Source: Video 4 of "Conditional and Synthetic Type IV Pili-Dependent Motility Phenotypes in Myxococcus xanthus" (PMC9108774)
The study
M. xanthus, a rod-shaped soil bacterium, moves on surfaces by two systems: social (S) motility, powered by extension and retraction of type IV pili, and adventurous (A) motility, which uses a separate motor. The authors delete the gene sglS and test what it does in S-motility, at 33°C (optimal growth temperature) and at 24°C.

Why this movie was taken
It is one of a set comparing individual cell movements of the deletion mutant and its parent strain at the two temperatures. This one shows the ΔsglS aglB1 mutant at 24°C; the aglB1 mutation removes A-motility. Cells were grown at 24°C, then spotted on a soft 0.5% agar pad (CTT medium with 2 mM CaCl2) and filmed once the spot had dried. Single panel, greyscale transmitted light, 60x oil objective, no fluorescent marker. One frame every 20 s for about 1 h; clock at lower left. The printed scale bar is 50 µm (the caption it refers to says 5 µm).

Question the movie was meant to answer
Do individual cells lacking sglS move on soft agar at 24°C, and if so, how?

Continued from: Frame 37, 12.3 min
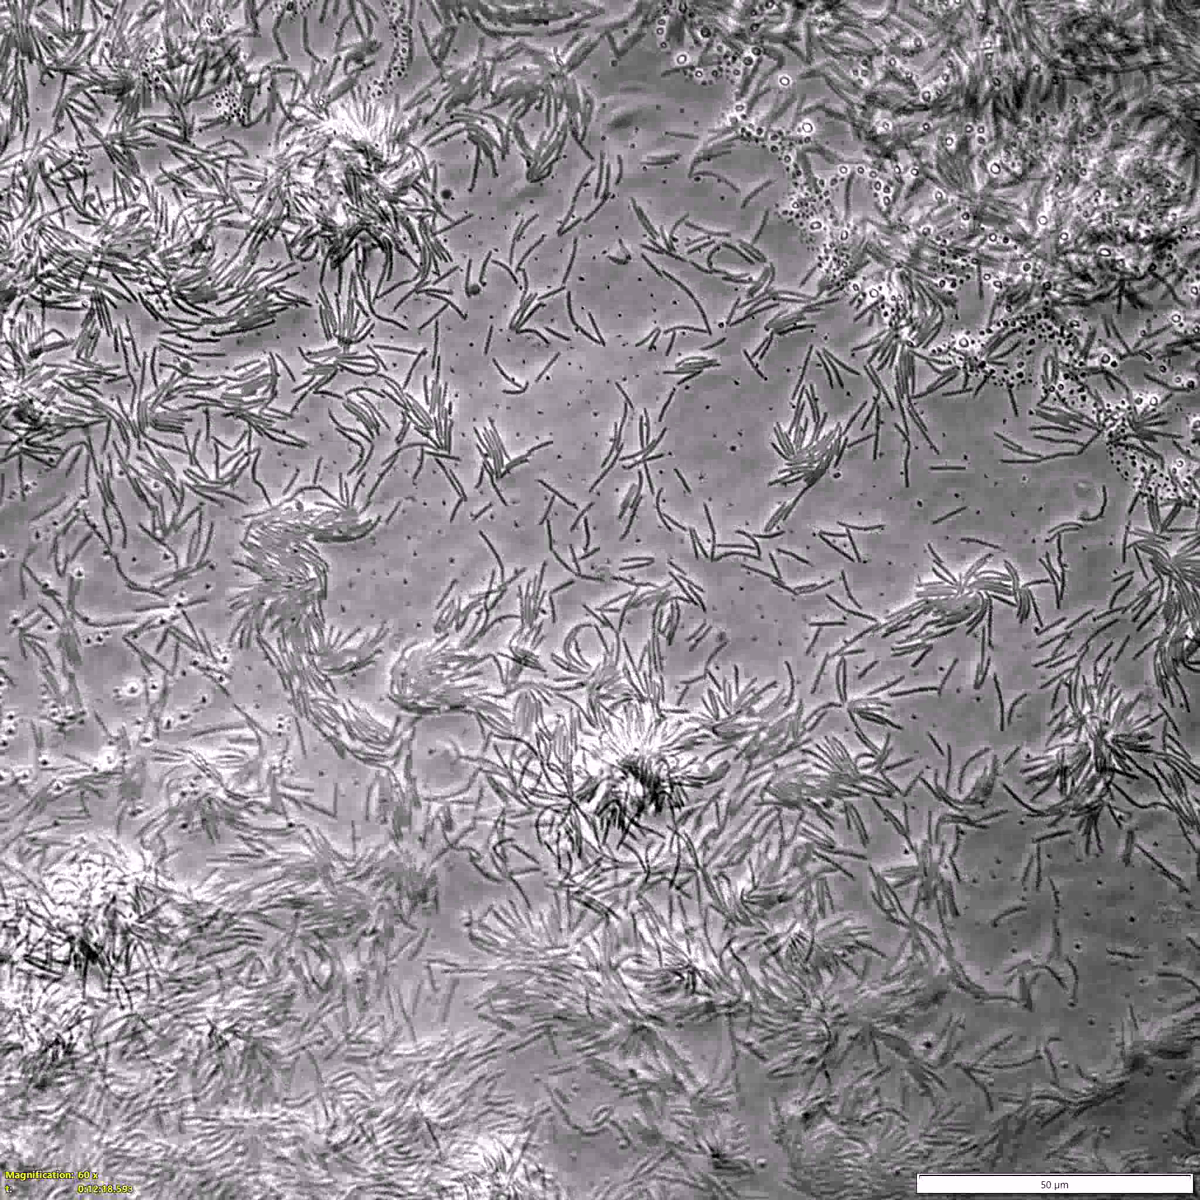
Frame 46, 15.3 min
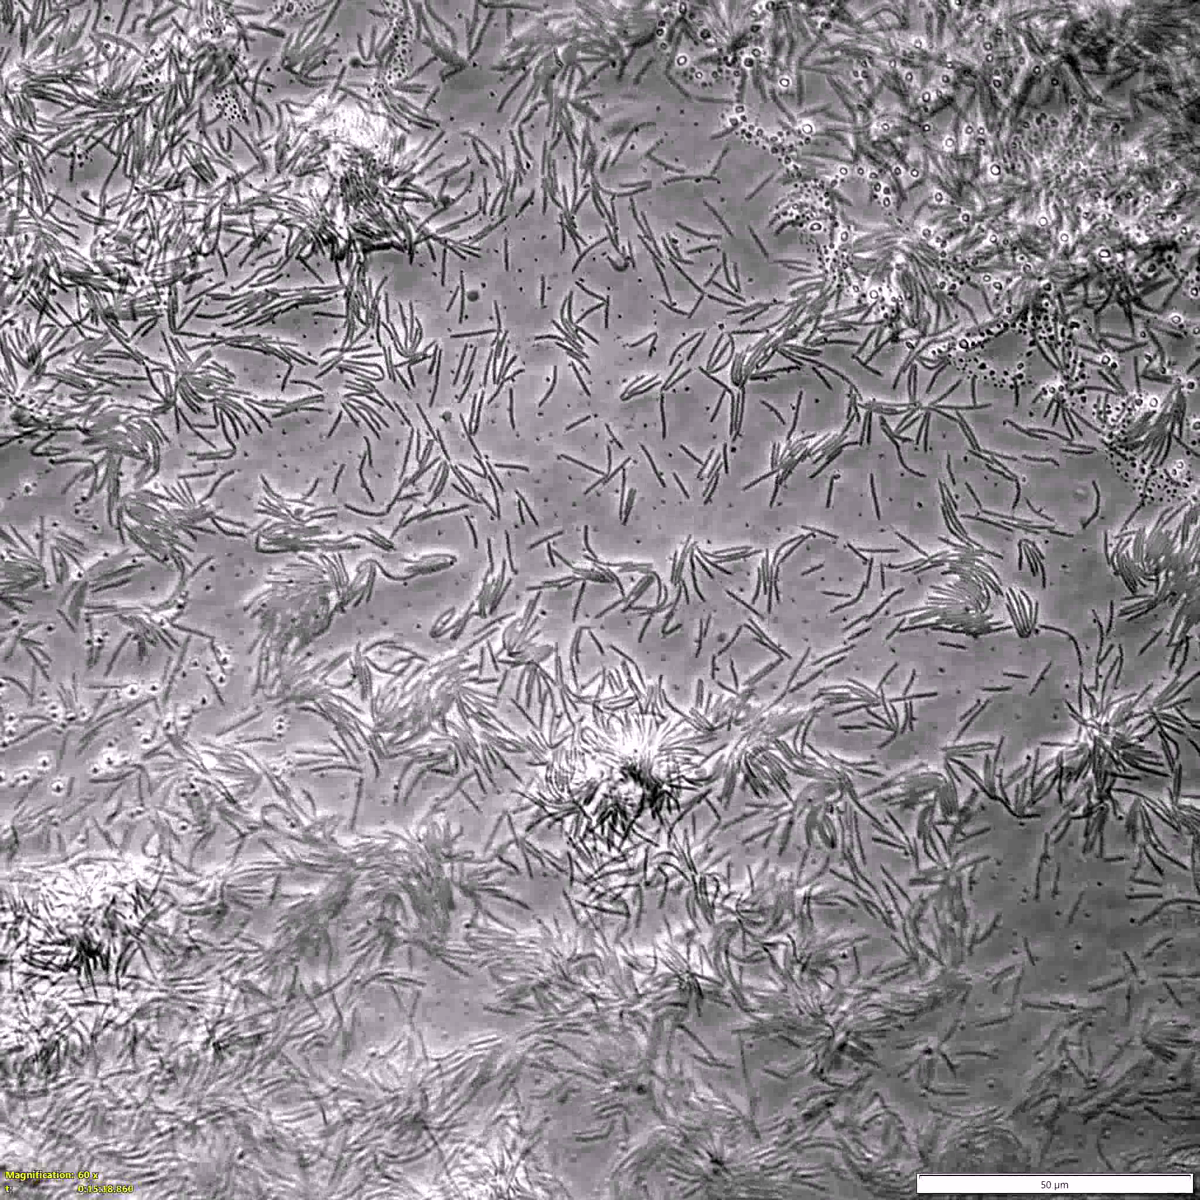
Cells lacking SglS do not keep the large stream together: the S-shaped body formed by 12.3 min breaks into smaller groups that keep moving. Its lower limb loses continuity first, within about a minute, and many of its cells seem to gather against the raft beside the central heap. That raft curls into a whorl by about 13.6 min, then opens into a fan by 15.3 min. The cells left in the upper part send out a narrow finger onto open agar by about 14.0 min, its tip gaining very roughly 9 µm between 14.3 and 15.3 min.

Reversible pilus contacts would probably allow both the curling and the escape, with cells pulling on one another around the whorl until some poles find new partners. Polarity switching could also break up a stream, but reversals were not resolved. The clearing now holds more scattered short groups, including a new star of cells meeting at their poles. A single rod there also glides about 6 µm along its own axis from 13.0 to 14.0 min without touching another cell, again with neighbours within a cell length. The isolated curved cell near the right-hand mass still has not visibly moved, while heap cores stay anchored.

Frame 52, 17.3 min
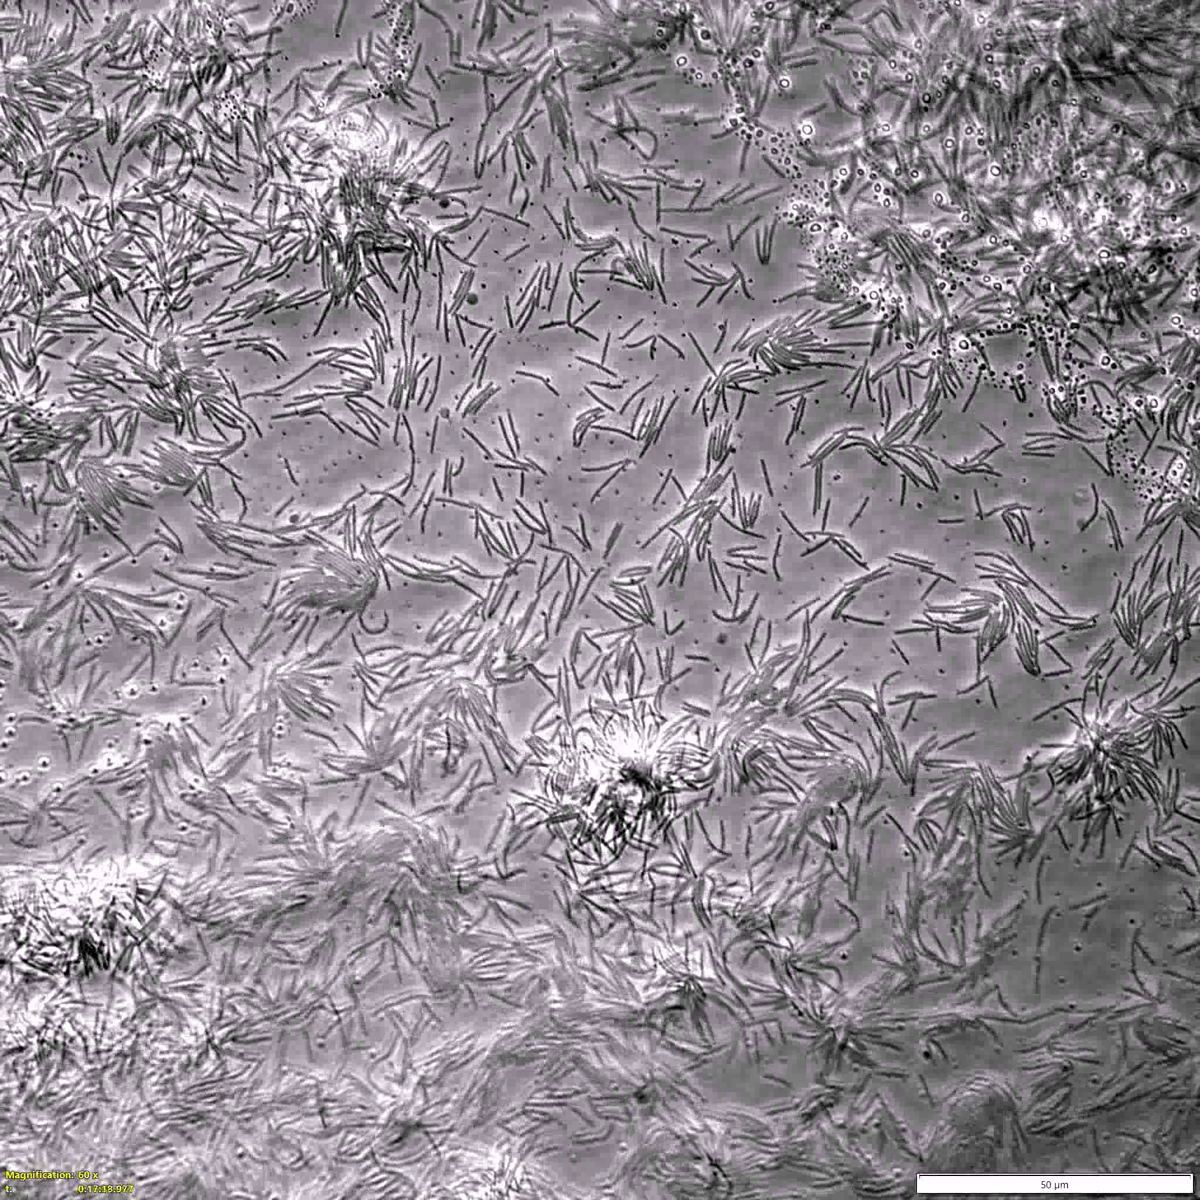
Cells lacking SglS now send a stream out of the right-hand mass into the clearing. The raft at that margin trails a narrow file onto open agar, which meets short groups below by about 16.0-16.3 min. The link to the raft then thins and opens by 17.3 min, leaving the file's cells with those groups. Most of the raft stays at the margin, so cells peel away individually or in small bundles, probably as pili catch new neighbours; a wet or polymer-lined path could also guide them.

Just below that mass, cells meeting in a star gather into a compact tuft by about 16.3 min, then draw out within a minute into a branched stream. Farther down, a small tuft joins the neighbouring fan, which then splays. Star-shaped contacts can therefore precede travel rather than trap cells, consistent with reversible pilus attachment. The star in the clearing has also dispersed. The isolated curved cell near the right-hand mass remains within roughly a cell length of its place although other single rods in the clearing have moved, so it is probably held down or immotile.

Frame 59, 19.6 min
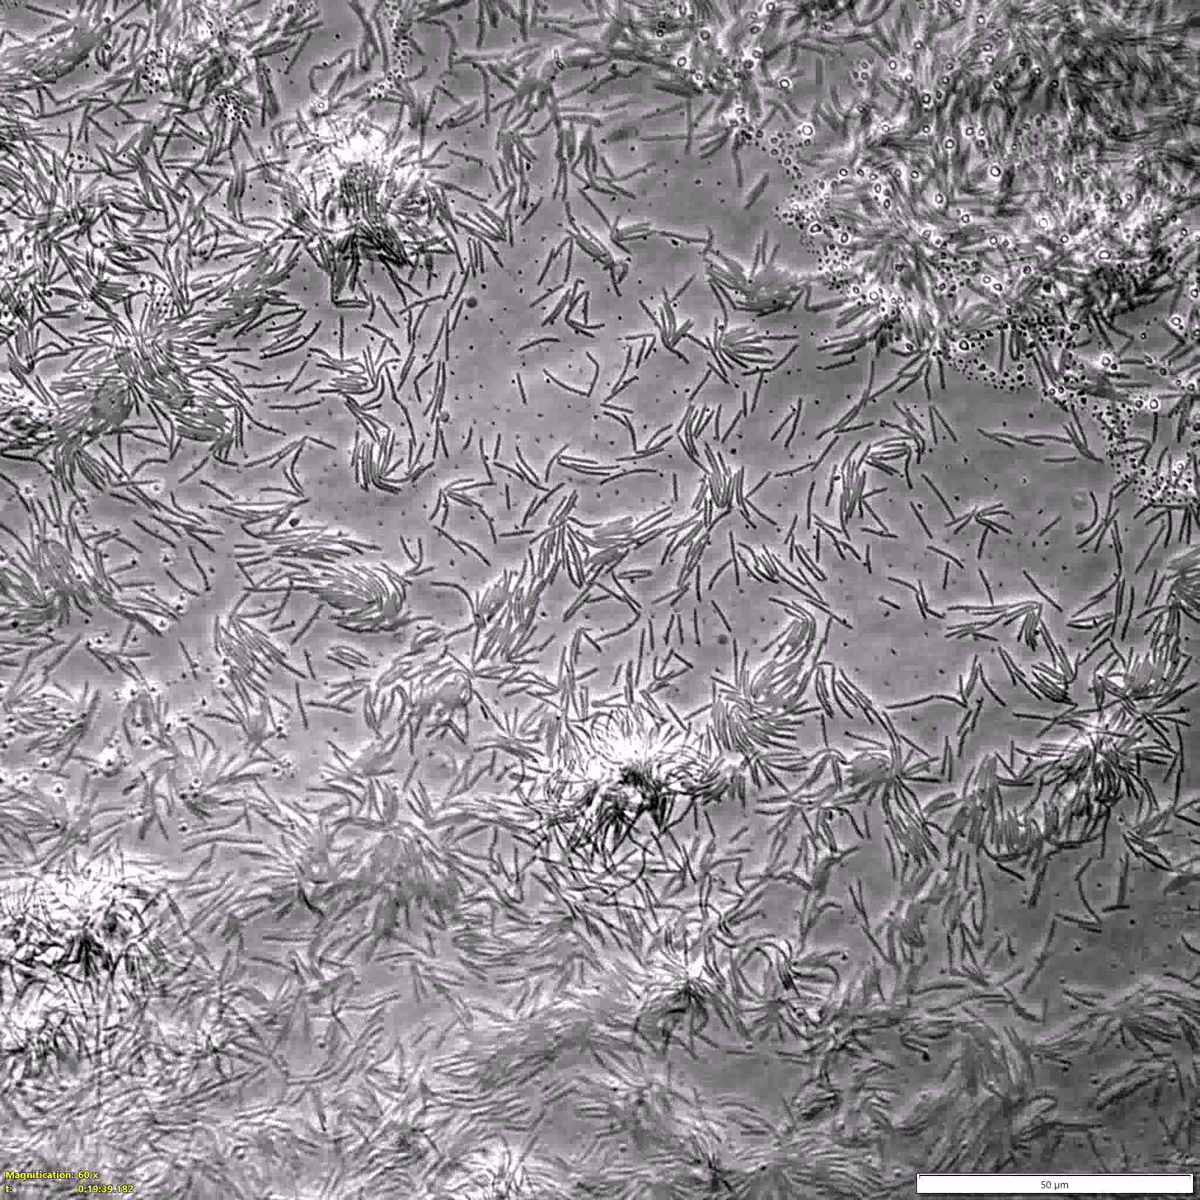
Cells lacking SglS are now consolidating around shared hubs. Inside the left-hand mass, crossing cells gather from about 18.0 min into a star, and by 19.0-19.6 min a thick, aligned bundle joins it to the upper-left heap, while other arms of packed cells leave it in different directions. The bundle builds within about a minute from cells already lying between the two groups, so they mainly reorient and close ranks. Pilus pulling on neighbours or their exopolysaccharide would probably do this; crowding could then help hold the alignment.

In the clearing, loose pairs and short groups likewise assemble into a diagonal stream, and cells below the upper-left heap run downward and curl into a hook by 19.0 min. Other links fail: the chain beside the raft below the left-hand mass breaks up, and the raft lengthens. Near the right-hand heap, one fan joins its lower edge while another thins. The isolated curved cell still hardly shifts.

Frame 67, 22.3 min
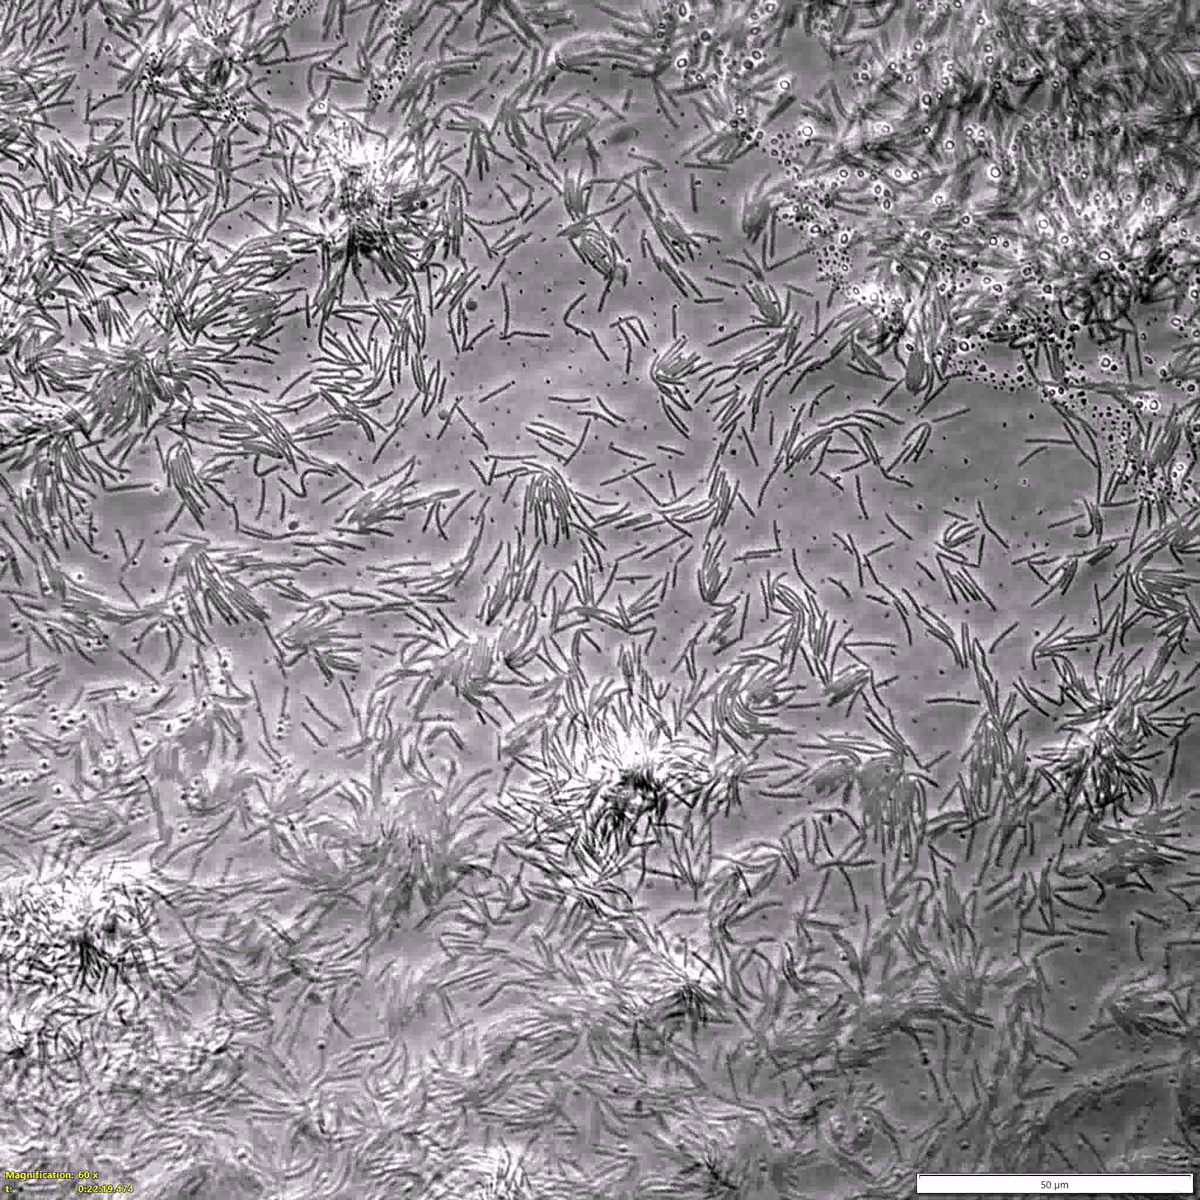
Cells lacking SglS abandon the link between the two left-hand groups while the hub at its end tightens, so gathering cells at one place does not stabilise its connections. By about 20.6-21.0 min, the thick bundle toward the upper-left heap has pulled into a compact raft, separate from the hub. Meanwhile, cells in the hub turn into a clearer star of radiating rods. This would fit many poles pulling toward a shared centre, although crowding could also orient them.

The hub also releases cells. A small raft on its clearing side opens and draws out, its front gaining very roughly 10–15 µm, mostly between 20.6 and 22.0 min. Below the upper-left heap, the hook breaks into a fan and its neighbourhood re-forms as a slanting bundle, while prongs of aligned cells emerge from the heap itself. The older curved raft farther down splays and splits. Assembly and release at neighbouring sites probably reflect pili continually exchanging partners, with no common flow direction.

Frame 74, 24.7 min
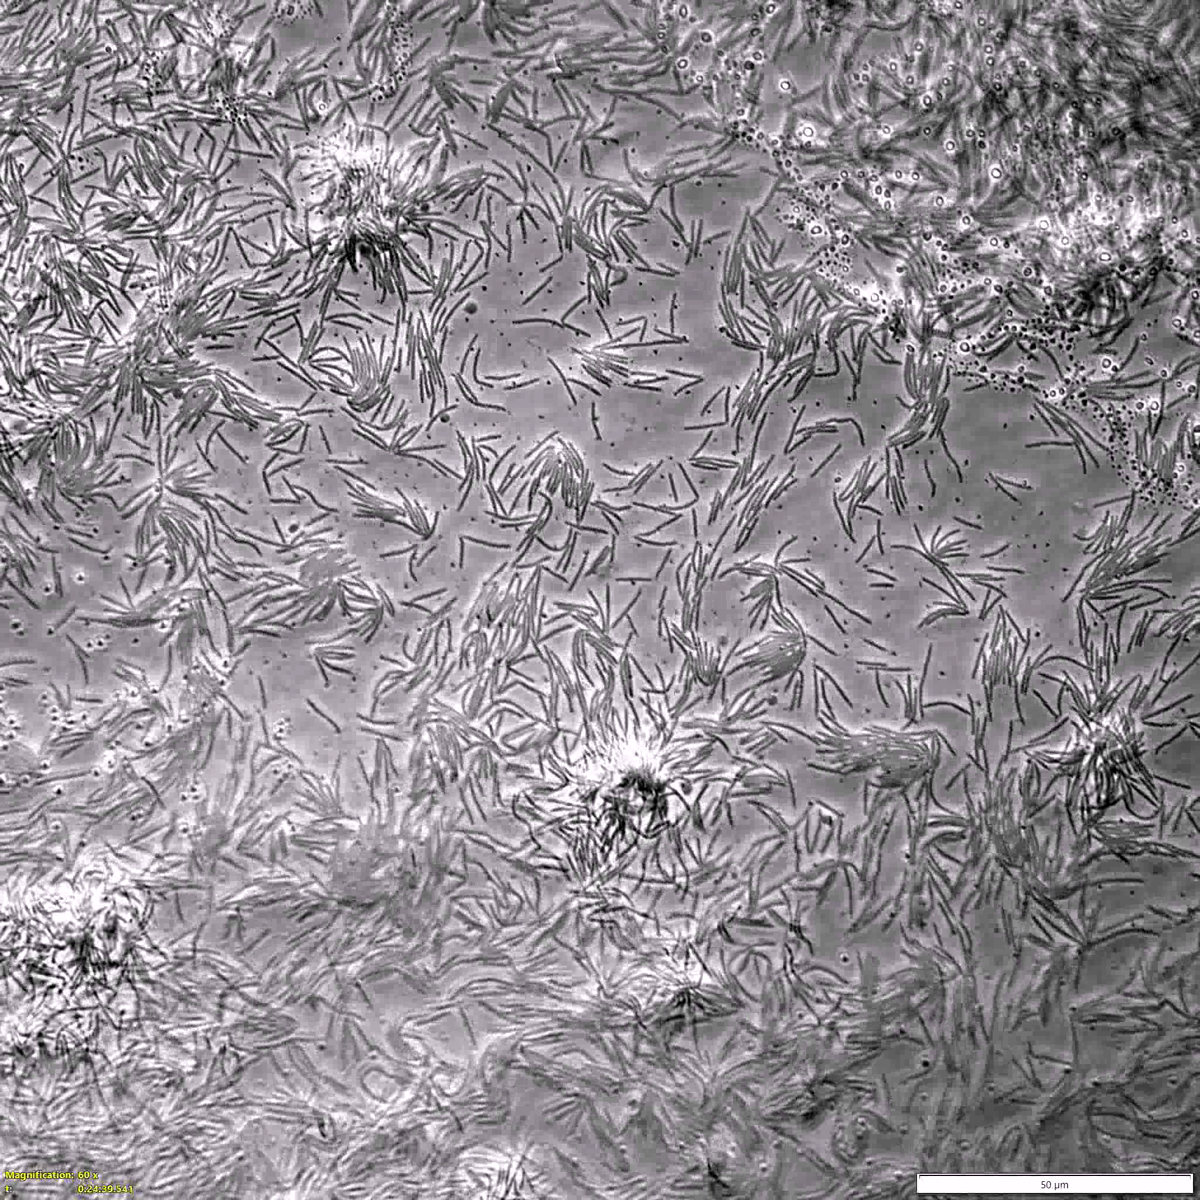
Cells lacking SglS now pull long, loose strings together into compact rafts while bridging the clearing elsewhere. Left of the central heap, nearly end-to-end strings shorten and break up. A small neighbouring raft curls tightly by about 23.0 min, joins these cells by 23.7 min, and by 24.7 min they form a dense raft with splayed margins. Pilus pulling between neighbours would probably gather a string this way, although polarity changes could also break it.

Along the right-hand mass, the arched raft in the clearing disperses as staggered bundles align into a slanting stream toward the central heap. A separate tongue leaves the mass margin, mostly after 23.7 min, reaching very roughly 20 µm into the clearing; cells already there may have joined it. The round bodies stay fixed, so this is not flow. A fan in mid-clearing keeps its place while its cells rearrange, so local activity does not always produce net travel.

